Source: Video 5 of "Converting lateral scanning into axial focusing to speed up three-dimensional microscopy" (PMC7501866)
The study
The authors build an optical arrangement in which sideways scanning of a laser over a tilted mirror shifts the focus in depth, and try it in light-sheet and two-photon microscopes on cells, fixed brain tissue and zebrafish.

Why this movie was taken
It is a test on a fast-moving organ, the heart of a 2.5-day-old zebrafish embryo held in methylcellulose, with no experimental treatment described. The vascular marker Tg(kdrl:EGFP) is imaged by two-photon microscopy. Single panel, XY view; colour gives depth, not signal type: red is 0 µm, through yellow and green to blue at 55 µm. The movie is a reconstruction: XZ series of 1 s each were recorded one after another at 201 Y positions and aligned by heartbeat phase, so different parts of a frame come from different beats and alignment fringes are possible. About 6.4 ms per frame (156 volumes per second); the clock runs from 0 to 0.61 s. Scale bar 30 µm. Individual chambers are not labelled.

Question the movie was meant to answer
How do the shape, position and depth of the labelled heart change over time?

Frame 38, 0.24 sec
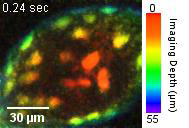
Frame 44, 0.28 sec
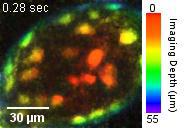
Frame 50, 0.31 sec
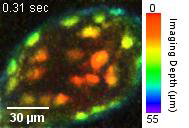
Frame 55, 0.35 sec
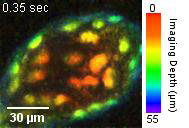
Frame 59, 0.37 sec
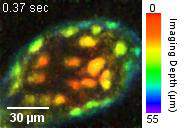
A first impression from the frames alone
Roof sinks first at the rounded end while the closed-end roof rises: depth change runs along the chamber during contraction. Seen: from about 0.28-0.31 s the two oval roof cells near the rounded end deepen. The mid-roof pair follows at about 0.35-0.40 s. Closed-end roof cells become shallower between 0.24 and about 0.37 s and deepen clearly only around 0.45-0.48 s. The two ends of one lining are therefore out of phase by roughly 0.1 s or more. The notes record pieces of this but never join them. Inference: contraction may travel from the rounded end toward the closed end, pushing blood and bulging the roof ahead of it, which would make the closed end a candidate outlet. A rocking tilt of the whole chamber is the main rival. If horizontal is X, X and Z come from the same beat at each Y, so this order is harder to explain by stitching than differences between the two long sides.

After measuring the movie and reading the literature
Rounded heart end sinks first; mostly chamber tilt?
In one beating zebrafish heart chamber, two roof cells near the rounded end move inward earlier than three cells near the other end, but once the tilting of the whole chamber is removed only one of those three is clearly late, so a contraction wave is not shown.

The first reader saw the lining of a beating zebrafish heart chamber sink first at its rounded end while closed-end cells rose. What cannot be tested comes first: there is one heart, no muscle, electrical or blood signal, and no raw XZ series. The test that could be added went partly against a contraction wave.

What is seen: I tracked nine roof cells and four rim cells and read depth from colour. Both ovals near the rounded end sink early, from about 0.28 s. The mid-roof pair follows, although it starts at the edge of the imaged volume, which exaggerates its delay. At the closed end, Video 5 shows small rises of 1-3 µm. In Video 4 only one of three cells, G, rises significantly (2.1 µm, CI 1.4-2.8), while another sinks. Axial resolution is about 2 µm.

The reader's safeguard against stitching is wrong. Video 4 loses rank along the horizontal exactly as its 21 Y slices predict, so the chamber lies along the stitched axis. Video 4, a continuous recording of the same heart, gives an unstitched clock. It puts Video 5 wrong by 1-3 frames at the measured cells. On that clock the closed-end cells lag oval A by 18, 10 and 3.5 frames, so a lag of 0.1 s holds for one of three.

What might it mean? Rigid rocking alone fits the roof early but not all 13 cells later. The rim does tilt by about 6°. With that tilt removed, Video 5 still shows a graded order (rho -0.77, p 0.015), but unstitched Video 4 does not (rho -0.46, p 0.21; half-times 59-68 for eight cells). G alone stays firmly late, by 9 frames, and not if one rim cell is omitted. One time course holds 97% of roof depth variance. In-plane spacing supports a sequence clearly in one of three closed-to-mid pairs. Rim-referenced rises stay below 2 µm, so no bulge is shown.

The source paper neither measures nor mentions this. At 3-5 days, ventricular contraction is already reported to spread from the apex. The safest reading is a small chamber tilt plus nearly simultaneous flattening, with a regional sequence possible but unproven. The colour-bar direction differs between movie and figure, so 'roof' may be the far wall.

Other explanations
1. Mechanical sequence from rounded to closed end, on top of tilt (about 30%). For: plain-depth order in both movies, rim-referenced order in Video 5, late G in Video 4 with most rim choices. Against: the rim-referenced gradient is not significant in the unstitched movie; D and I are no more than 2 frames from A there; C1/C2 are clipped. In-plane evidence is mixed: G-D lengthens 22.3 to 25.5 µm (f40-f48), but H-C2 does not (30.1 to 30.1), I-C1 barely does (22.8 to 23.5), and L-G shortens (13.5 to 11.9), so 1 of 3 closed-to-mid pairs clearly supports it.
2. Pure rigid rocking (about 10%). For: up to f52 a rigid rotation fits 9 roof cells to 1.1-1.3 µm. Against: with 13 cells the residual is 1.8-2.2 µm at f48-52, 3.9 at f60 and 7 at f72.
3. Blood pushed ahead bulges the closed end (about 3%). Rim-referenced rise before the fall: Video 5 G 0.9, H 1.6 µm; Video 4 G 1.7, I 1.8, H 0 µm; all below the roughly 2 µm resolution, and rim cell L rises too.
4. Stitching (about 2% as the whole cause, but it inflates the gradient). The chamber axis is Y, the stitched axis: Video 4 singular values fall fivefold at rank 13 horizontally, as 21 slices predict, and not vertically. So the first reader's safeguard is wrong. Video 5 phase errors are 2-3 frames at G/H, 1 at A/B, up to 8 at the far left edge.

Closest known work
Nearest: PMC8284633 (opened): zebrafish ventricle at 3-5 dpf, 200 volumes/s, segmental wall displacement; says ventricular contraction propagated from the apex and relaxation rotated toward the atrium, with rapid motion in diastole. Same: regional differences in wall motion within a beat. Differs: older, myocardial label, four segments, blood cells tracked. Left as new here: only a cell-by-cell depth description in one 2.5-dpf heart, with an unproven sequence.
PMC2430899 (opened): calcium mapping; conduction delay at AV canal and OFT at 48 hpf; outer curvature to base by 100 hpf. Electrical only.
PMC5747520 (opened): cell-accurate calcium mapping, 36-52 hpf, inflow-to-outflow ring-like activation, uncoupled hearts.
PMC3751826 (opened): 2D endocardial wall motion, peristalsis at 20-30 hpf.
PMC5679653 (opened): 4D ventricular wall motion at 4 dpf for flow models; no regional phase in the passages read.

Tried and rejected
My first draft held that a regional sequence survives tilt removal, from Video 5 only. Repeating that test in unstitched Video 4 weakened it, so I withdrew it as the best explanation. 
The caveat that horizontal is X: rejected. JPEG 8-pixel blocks swamped the slice-spacing test; noise autocorrelation did not settle the axis. Rigid-only fit rejected. Bulge tested against rim cells: nothing above resolution. Dropping each rim cell in turn: G remains the last or joint-last unclipped roof cell among G, H, I, A, B in Video 5 for all choices, and in Video 4 for 4 of 5 choices; without L it is 60, level with the rest. Electrical, flow, second-fish and raw-XZ tests cannot be run.

